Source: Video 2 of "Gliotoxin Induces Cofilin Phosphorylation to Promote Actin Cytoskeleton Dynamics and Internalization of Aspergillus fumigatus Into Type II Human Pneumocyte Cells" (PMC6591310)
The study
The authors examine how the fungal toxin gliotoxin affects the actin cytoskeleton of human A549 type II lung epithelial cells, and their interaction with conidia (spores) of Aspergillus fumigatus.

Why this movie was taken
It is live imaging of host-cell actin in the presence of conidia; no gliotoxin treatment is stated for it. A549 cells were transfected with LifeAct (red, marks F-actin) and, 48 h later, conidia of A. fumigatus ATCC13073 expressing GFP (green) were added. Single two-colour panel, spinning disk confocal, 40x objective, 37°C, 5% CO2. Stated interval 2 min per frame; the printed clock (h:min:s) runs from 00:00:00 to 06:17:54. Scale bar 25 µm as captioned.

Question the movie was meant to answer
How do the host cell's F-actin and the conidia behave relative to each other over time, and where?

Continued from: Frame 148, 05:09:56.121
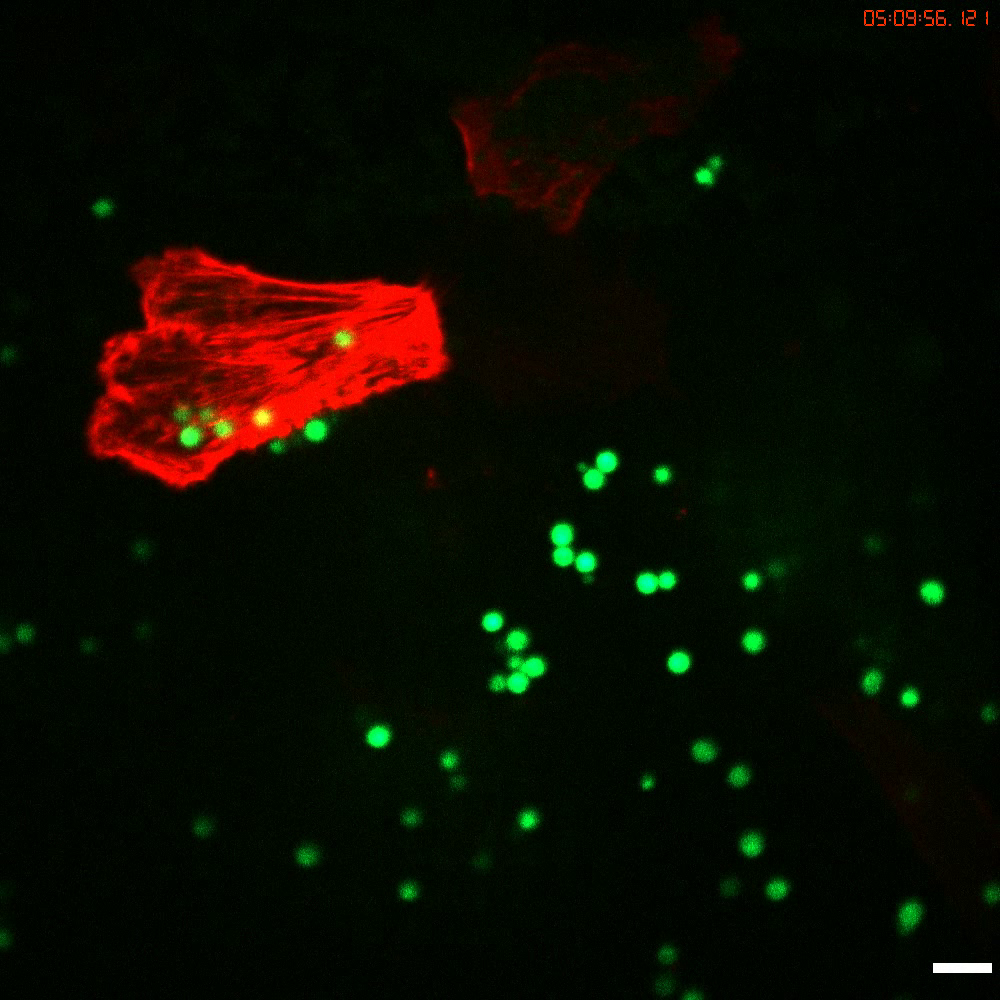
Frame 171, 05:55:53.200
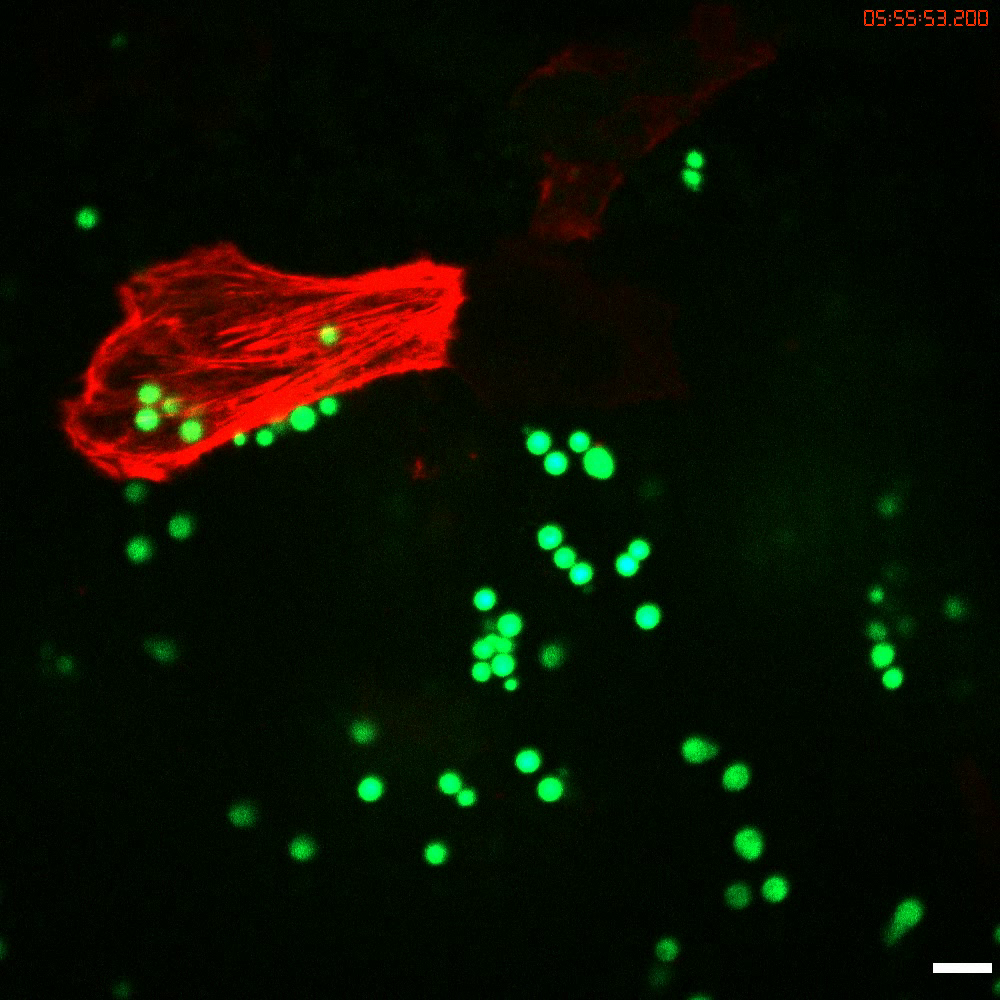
The cell stretches both ways: its front gains about one conidium width, mostly before 5:38, while its rear also spreads outward by nearly one toward a dim neighbour. Rear protrusion or attachment to that neighbour could do this, so the rear is no longer simply anchored. The lobes merge into a smoother front, and finer parallel stress fibres and a taut flank bundle suggest sustained tension.

Four grouped conidia move forward with the front, by up to two widths, still fitting internal cargo. Between 5:24 and about 5:36 the spore lying in dense flank actin travels inward and forward by over two widths and joins them. It crosses the stress-fibre region without dimming, as expected of a spore carried within the cell, though one dragged along the surface could look the same. All six interior spores therefore remain, two of them faint because they sit out of focus. Others line the flank without entering or gathering clear actin rims.

Away from the cell, the tapered conidium has lengthened into an unmistakable germ tube, and at least one other is now drawn out to a point. A weakly labelled neighbour also withdraws one side, showing that such retraction is not unique to the spore-bearing cell.

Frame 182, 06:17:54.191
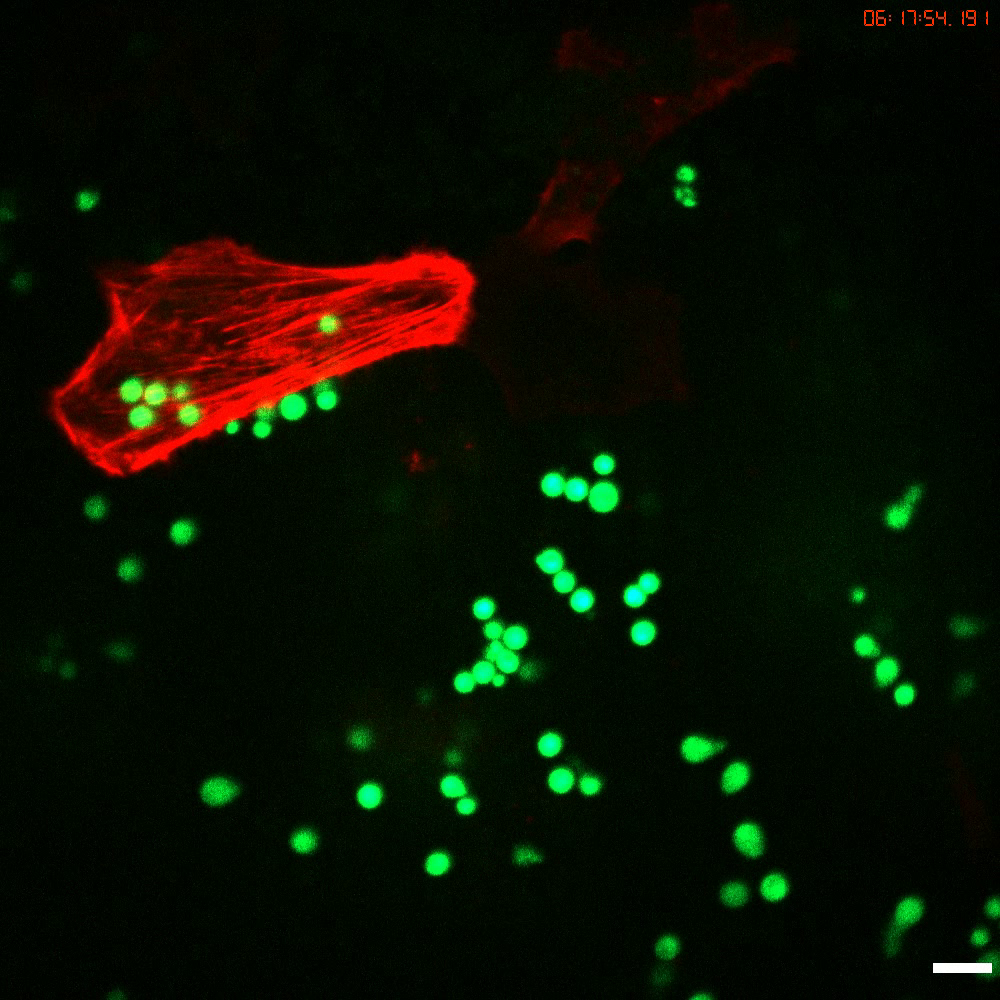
The host cell holds itself taut while fungi outside it germinate. Its front and rear each extend by at most half a conidium width, and the front straightens between two pointed corners as stress fibres persist along the body. This fits contraction balanced against adhesions at both ends, with little net crawling.

The same six spores remain within the outline, and the two that were faint brighten as they come back toward focus. All six look round and lack clear actin rims, and the flank spores remain outside. Long retention and co-movement favour uptake of several, but this movie cannot rule out spores bound on top.

Away from the cell, at least three conidia now extend tapered projections, supporting the earlier germ-tube reading; another grows a small bump. This polarised growth probably depends on the fungus's own cytoskeleton, which LifeAct in the host does not report. Spores outside now look about one and a half times as wide as when they arrived, and grouped interior ones have enlarged too, so being in or on the cell has not stopped swelling. Most outside spores are still round, so six round interior spores do not show that the host suppresses germination.

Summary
The A549 cell moves by coupling actin-driven protrusion to actomyosin contraction through adhesions, and settled conidia bind to this moving surface. Its tail recoiled at 0:45–0:51, before any spore touched it, and was gone by 1:22. The cell then compacted, and its former tail side kept withdrawing until about 2:32 while a flank protruded, so its long axis turned and stress fibres realigned.

The first conidium reached the edge at about 0:55. About eight overlapped the cell by 1:50–2:08, but most faded between 2:08 and 2:32, even from higher sections; a corner spore stayed. At 3:00–3:04 the margin advanced and another spore moved inward to meet it. By 3:40 four lay within the outline along that margin, plus one near the opposite tip, probably the corner spore. As the cell crawled (4:00–4:23) and stretched (to 6:18), these and a later arrival travelled with it, making six, and none was lost. Repeated hold-then-slip retractions fit adhesions failing under tension. Meanwhile outside conidia widened about one and a half times; one was tapering by 5:10, and several had projections, probably germ tubes, by 6:18.

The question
The movie answers this partly. F-actin stays mainly in stress fibres and the cell cortex, while conidia meet it at the margin, become overlapped by actin and then move with the cell. The clearest local response is a closed LifeAct ring fitting the corner spore, best seen at 1:50–2:08, away from bright cortex and gone by 2:10. In other work such rings surround conidia during uptake by A549 cells (PMC8198894). The protrusion meeting a spore at 3:00–3:12 is the second. Sections at 3:10 and 3:48 show spores bright within the cortical outline; with their co-movement, they favour uptake of several. Missing rims on the others count little against this, because LifeAct expression itself reduces actin rings (PMC8198894). Without an outside-only spore stain or full depth sections, attachment on top remains possible, and one well-labelled cell cannot show how common this is.

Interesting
1. Interior conidia stay grouped and travel forward with the front (4:23–6:18), and one crosses from the flank to join them (5:24–5:36). They may be in compartments carried by the cytoskeleton, or held together on the surface. Co-movement is clear, the mechanism uncertain. Test: outside-only spore staining, LAMP1 imaging and microtubule or myosin inhibitors.

2. All six interior conidia remain round while a few outside put out projections. In A549 cultures, 11.5% of internalised spores germinated by 12 h against 57.8% on the cell surface (PMC7468521), so the host may delay germination. Most outside spores here are round too, so this movie adds little. Test: time germination of verified internal and external spores across many cells.

3. Outside conidia gather into clusters and drift together (3:40, 6:18). Unlabelled neighbours may carry them, or swelling may expose sticky walls. Clustering is clear, its cause is not. Test: label all host membranes, and repeat without host cells.

The captioned 25 µm bar makes the cell about 250 µm long and early conidia 7–8 µm wide; in the companion movie its own 25 µm bar gives conidia of about 4 µm. A bar of about 10–13 µm would suit better, so absolute distances need checking. GFP images and the clock repeat in some frames while LifeAct changes, so depth comparisons at 2:10 and 2:56 are unsafe.

